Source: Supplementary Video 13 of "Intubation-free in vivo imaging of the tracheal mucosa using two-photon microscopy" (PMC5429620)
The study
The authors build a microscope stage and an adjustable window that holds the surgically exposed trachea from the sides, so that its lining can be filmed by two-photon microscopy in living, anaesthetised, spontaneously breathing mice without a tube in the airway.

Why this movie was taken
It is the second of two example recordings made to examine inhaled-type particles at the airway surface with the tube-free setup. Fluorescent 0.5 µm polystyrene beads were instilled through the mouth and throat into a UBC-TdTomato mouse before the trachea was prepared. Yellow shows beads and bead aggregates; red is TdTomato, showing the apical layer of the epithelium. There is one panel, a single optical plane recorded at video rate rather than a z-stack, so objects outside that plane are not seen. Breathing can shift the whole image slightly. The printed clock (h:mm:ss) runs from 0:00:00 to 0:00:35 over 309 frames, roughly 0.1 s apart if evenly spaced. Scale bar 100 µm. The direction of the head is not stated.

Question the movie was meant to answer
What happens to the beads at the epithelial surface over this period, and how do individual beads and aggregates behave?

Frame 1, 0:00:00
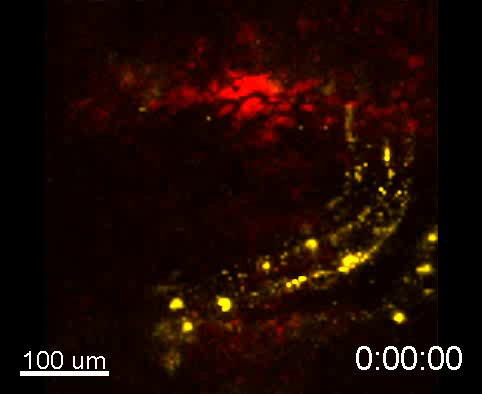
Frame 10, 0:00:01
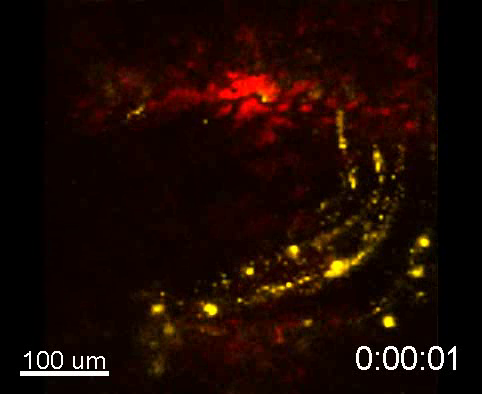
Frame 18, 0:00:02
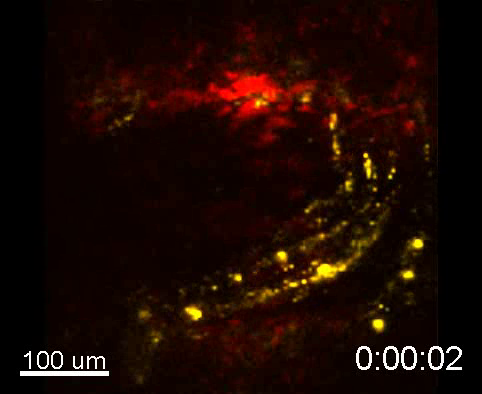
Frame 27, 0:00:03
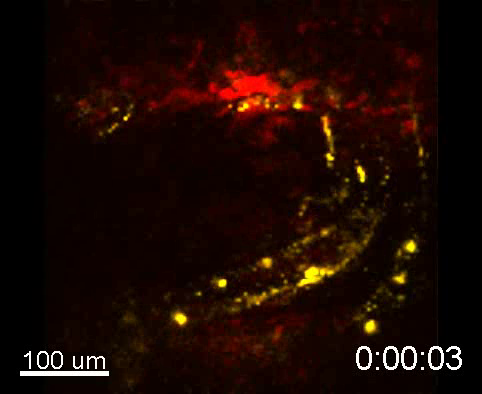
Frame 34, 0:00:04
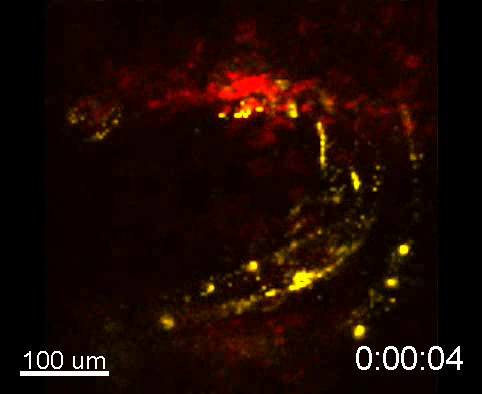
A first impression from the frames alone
Acceleration and narrowing of the bead stream may be one process: a mucus sheet being funnelled. Seen, measured roughly on the sheets with the scale bar and taking the long epithelial band as reference: the path angle falls steadily across the field. It is about 36° for the aggregate that crosses the bright cells, about 30° for the near end of the outer arc, about 19° for the brightest aggregate and the rear clump of the trailing pair, and about 10° for the front clump. All tilt the same way, so the tracks converge toward a line near the opposite epithelial patch. The notes report slight narrowing and, separately, a rise in mid-field from about 11 to over 20 µm/s. Inference: a thin layer that narrows sideways must speed up, thicken or leave the plane. A transverse gradient of a few hundredths per second, acting with a downstream gradient of similar order, fits a coherent incompressible sheet without needing stronger cilia downstream. The persistent same-handed tilt could also mean helical transport, if the band marks the tracheal axis.

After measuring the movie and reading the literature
Bead stream narrows and speeds up in trachea
In one film of a live mouse windpipe, bead tracks converge while most beads speed up downstream; the two effects nearly balance over the whole view, but not in its upstream half and not in the sister film, so a single narrowing sheet of constant thickness is not a sufficient explanation.

Mucus in the airway is pushed by cilia and carries trapped particles towards the throat. The first reader noticed that bead paths tilt less across the field, that the stream narrows and that beads speed up, and proposed one cause: a thin sheet squeezed sideways must run faster.

Two things the idea needs could not be tested: layer thickness and flow out of the plane. Cilia are not visible, so causes stay untested. One test came out against it: Video 12, the only other video-rate film, converges similarly but does not accelerate (79 tracks).

The observation itself holds. Of 147 tracks, upper ones run at about 38° (59 tracks) and lower ones at about 20° (42 tracks), so they converge downstream. The quoted 10° is too shallow. About 34 of 46 long tracks accelerate, but 4 of the 14 longest slow down. An assumed curved wall barely changes the angles. Scan distortion is unlikely over the part of the scan that Video 12 covers. Speed change is unrelated to spot brightness or width, though bright clumps are saturated.

The reader's proposed refutation was stretching far above convergence. Over the whole field it fails: 0.026 against 0.021 per second, ratio 0.81, interval 0.58 to 1.05, or 0.73, 0.55 to 0.92, without a time term. An area-preserving flow predicts unseen tracks as well as a free linear one, and that test has power. The upper field and the late frames also balance.

Elsewhere the balance breaks. In the upstream half stretching exceeds convergence by both methods used, beyond what a synthetic incompressible field gives. The lower field does the same. Downstream contraction appears by one method of two. Leaving out the slow right edge makes convergence slightly the larger term, so the excess rests on beads there. Triangles show no local link but are noisy.

Narrowing and speeding up therefore look separable, and a constant-thickness sheet is not sufficient. Uneven local drive is my preferred cause, at even odds, and is inferred. Helical transport cannot be judged without head and axis; Video 10 stripes tilt the other way in the image. Intubated beads stay nearly put.

The source paper gives rafts and one mean velocity per aggregate, and no angles or gradients were found in it. Non-linear rafts at different rates are already described in mouse trachea (PMC8959816). What is left as new is a deformation rate for one raft in one film.

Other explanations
1. One incompressible sheet of constant thickness, funnelled (the reader's): about 25%. For: whole-field balance, area-preserving fit as good as a free one. Against: upstream and lower-field divergence, Video 12.
2. Thickness change over wall relief as the main cause: about 12%. For: expansion upstream, a mid-field red column where wall meets plane. Against: no z data; downstream contraction found by only one method.
3. Curved-wall projection: under 5%. For an assumed cylinder of radius 300 to 750 µm, angles move about 2° or less and divergence by about 0.001 /s. The true wall shape and tilt were not measured.
4. Depth sampling (beads at different heights have different speeds): about 6%. Within-track acceleration and like gradients for compact/wide and dim/bright spots argue against it; speed change is unrelated to brightness or width (r 0.01 to 0.04). Many bright clumps are saturated, which weakens the brightness test.
5. Scan distortion or timing: about 2%. Video 12 vx is flat from 280 to 400 px (-19.4 to -20.1 µm/s) and lower at 200 to 280 px; it does not cover the far left.
6. Helical transport (not exclusive of the above): cannot tell. Head and axis are not marked; Video 10 stripes tilt the other way in the image, about 15°.

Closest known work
PMC8959816 (opened in passages): nearest. In mouse trachea, beads move as rafts or streams, often not linear or parallel to the long axis, at different rates. Same: organism, raft transport, oblique and uneven paths. Left as new: a measured in-plane deformation rate within one raft and its test against area preservation.
PMC5434541 (opened): excised sheep and pig trachea; beads form strings, use favoured tracts and in pigs move circumferentially to the ventral wall (citing Hoegger et al., original not opened). Differs: species, 103 µm beads, millimetre scale.
PMC8620232 (opened): pig mucus threads collect beads and gather into larger assemblies; no deformation rate in the passages read.
PMC5799192 (opened): human culture mucus swirls turning at constant angular velocity with locally organised cilia; no axial stretch measured in the passages read.
PMC12779159 (abstract only): simulation of ciliary density and spacing.

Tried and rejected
Clock digits were tracked by mistake and removed. At least one of 46 long tracks looks like a linking error (6.3, 0.4, 10.0 µm/s) and was left in. A time term, concurrent pairs, halves, early/late, near/far, compact/wide and dim/bright subsets, a permutation null, a mirrored-field power check, synthetic incompressible fields and a curvature correction were run. A check failed on an import. My first submission mentioned a sign slip in the drift correction; rereading the code, both axes were corrected with the right sign, so that remark is withdrawn. Video 12 is a limited test: narrower field, mostly one part of the scan, and a strong path-bending term (-0.042 /s), though its stretch interval excludes 0.026 /s.

